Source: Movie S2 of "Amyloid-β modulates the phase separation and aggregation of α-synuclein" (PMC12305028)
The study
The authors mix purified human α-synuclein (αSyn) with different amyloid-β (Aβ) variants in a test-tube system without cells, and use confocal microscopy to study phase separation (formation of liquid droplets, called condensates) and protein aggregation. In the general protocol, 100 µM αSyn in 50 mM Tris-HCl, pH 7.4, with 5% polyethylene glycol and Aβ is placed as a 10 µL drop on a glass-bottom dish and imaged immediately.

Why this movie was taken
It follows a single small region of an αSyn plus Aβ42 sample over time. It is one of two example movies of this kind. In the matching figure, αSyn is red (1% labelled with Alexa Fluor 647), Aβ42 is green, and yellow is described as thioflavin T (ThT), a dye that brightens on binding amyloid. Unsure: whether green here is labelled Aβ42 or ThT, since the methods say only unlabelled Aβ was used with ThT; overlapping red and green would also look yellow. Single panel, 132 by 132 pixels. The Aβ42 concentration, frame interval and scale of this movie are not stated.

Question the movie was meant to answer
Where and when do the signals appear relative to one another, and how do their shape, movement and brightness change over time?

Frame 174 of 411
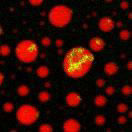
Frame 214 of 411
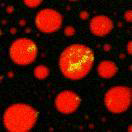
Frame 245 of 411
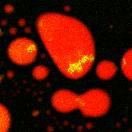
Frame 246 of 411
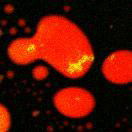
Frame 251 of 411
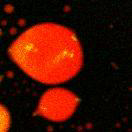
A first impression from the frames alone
ΑSyn droplets are consistently displaced to the left of their fixed Aβ42/ThT clusters, and large bodies later migrate the same way. Seen: several clusters that begin inside or beside a nascent αSyn droplet end on its right-hand rim while keeping their place on the glass, and the αSyn body lies to the left. The lower-middle droplet creeps left over many frames. The bottom-left droplet pulls left into a teardrop and snaps off. A large body then enters from the right, the lower droplet shifts left, and a round droplet travels left into the main body. Early suspended specks (92-94) drifted to the right, so the same flow does not simply continue. Inference: one polarity shared by several droplets suggests a directional drive, such as reversed near-glass flow, a crowder or protein gradient (diffusiophoresis or Marangoni stress), or a wettability gradient. A growing droplet pinned on one side would also recentre, but that does not explain why the pinned side is nearly always the same. The notes mention leftward recentring without treating it as a shared polarity. The sample is only a handful of droplets.

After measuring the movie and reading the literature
Protein droplets grow mainly toward one side
In all three movies most tracked α-synuclein droplets (424 of 448 tracks) shifted left as they grew while their right edges on average stayed nearly still; why they do so is untested.

What cannot be tested comes first: there is no gradient measurement, no view of the drop edge, no flow tracer once specks have stuck, and no amyloid-β-free movie. The direction is seen; its cause is inferred.

The first reader saw several α-synuclein droplets lying left of their amyloid-β clusters and worried about sample size. The leftward shift is much broader: 83/88, 86/89 and 255/271 tracks in S2, S3 and S1, 424 of 448 together (S2 first pass 73/78). S2 and S3 may share a session. Large clusters stay within about 1 px and the stage is steady, although two small specks slid about 3 px left.

The shift is mostly one-sided growth rather than translation. On average the right edge is nearly still while the left advances, and leftward speed has a median close to the radial growth rate. It is not exact: individual ratios span roughly 0.4 to 1.8, some windows have moving right edges, S2 and S3 pooled slopes are about -0.5 with intercepts near -3, and three early windows show no correlation. A smaller growth-independent drift is therefore not excluded. Drift ends when growth ends.

Droplets with little green behave alike, so visible amyloid-β clusters are not the sole cause. Core position follows the bias clearly in S1, 60/63 at frame 250, but not significantly in S2, the movie in question.

The left is where condensation starts in all three movies, and dye brightens left first in S2 and S3 but not in S1's green channel. Fig. 1 shows left-first onset even for α-synuclein alone, and an earlier assay paper describes condensates at a drop's edge. I infer an evaporation-edge gradient with a held trailing contact line, about 50%. Specks moved right around onset in S2 and S3, against the proposed reversed flow; S1 gave no flow reading. A force on whole droplets was suggested by a loose merger test but not by a stricter one, 23/44 left. The abrupt large-body moves in frames 240-256 are coalescence.

The source figures of these movies contain the asymmetry but the text examined does not discuss it. Edge-first separation in drying drops and gradient-driven condensates are known; one-sided growth with a nearly still rear is what is left as new. Off-centre cores in drop-cast assays may thus partly reflect directional growth.

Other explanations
1. Directional force on the whole droplet (diffusiophoresis, Marangoni, wettability gradient): about 25% as a contributor. For: S2/S3 intercepts near -3 px per 100 frames; slow-growing S1 tracks 9/9 left, -1.3±0.6; teardrops and a speck left behind, though a merger beyond the field edge could do that; a loose merger test gave -1.9±0.6 px, 37/54 left. Against: the stricter merger test gave -0.44±0.52 px, 23/44 left (S1 12/15, S2 1/2, S3 10/27), and speed usually follows growth rate.
2. Near-glass flow dragging droplets: about 10%. Specks moved right at about 2 px/frame in S2 70-115 and S3 60-85, opposite to the droplets. S1 cross-correlation showed no flow, being dominated by stuck specks, so the flow is seen in 2 of 3 movies. Later flow is unmeasured.
3. Tilt and gravity: about 3%; no consistent size dependence (one S1 window showed larger droplets slightly slower leftward).
4. Pinning by visible Aβ clusters alone: under 10%; low-green droplets behave alike. Unseen specks may help hold the rear.
5. Stage drift, channel offset, tracking bias: under 2%.
6. Coalescence geometry: explains the abrupt large moves in frames 240-256, which are not evidence for a shared drive; not the smooth drift.

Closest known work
Nearest opened: PMC8160217 (passages), phase separation in an evaporating PEG/dextran sessile drop. Same: onset at the rim and a front moving in. Differs: compartments there are carried inward by Marangoni flow; here droplets on glass extend the opposite way to the specks. What is left as new: measured one-sided growth with a nearly still trailing edge in protein condensates.
PMC11082165 (opened, passages): BSA/PEG condensates swim along gradients toward dissolution and stay pinned on a stickier coating. Differs: here the advance is tied to growth and points to where condensation began.
PMC10402192 (opened, passages): condensates migrate in imposed salt gradients by diffusiophoresis. Differs: imposed gradient, no growth-coupled rear pinning in the passages read.
PMC9992821 (opened, keyword passages): earlier αSyn condensate assay with a movie of condensates forming at the edge of a drop; no migration passage found.
PMC12395293 (opened, keyword passages): Aβ40/αSyn drop-cast assay; no drift passage found.
PMC8954583, PMC5428518 (not opened): drying PEG-containing drops.

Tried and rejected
Stage drift, channel offset, duplicated frames: rejected. Visible-core pinning as sole cause: rejected by low-green droplets. Common force shown by mergers: loose test positive, stricter test negative, so not claimed. Core polarity in S2 alone: not significant, 5-9 droplets per frame. Independence of S2 and S3: unresolved. Fast leftward travel of the round droplet in frames 256-283: not tracked separately, not counted. Not run and not possible here: gradient or later-flow measurement, sealed chamber, Aβ-free movie.

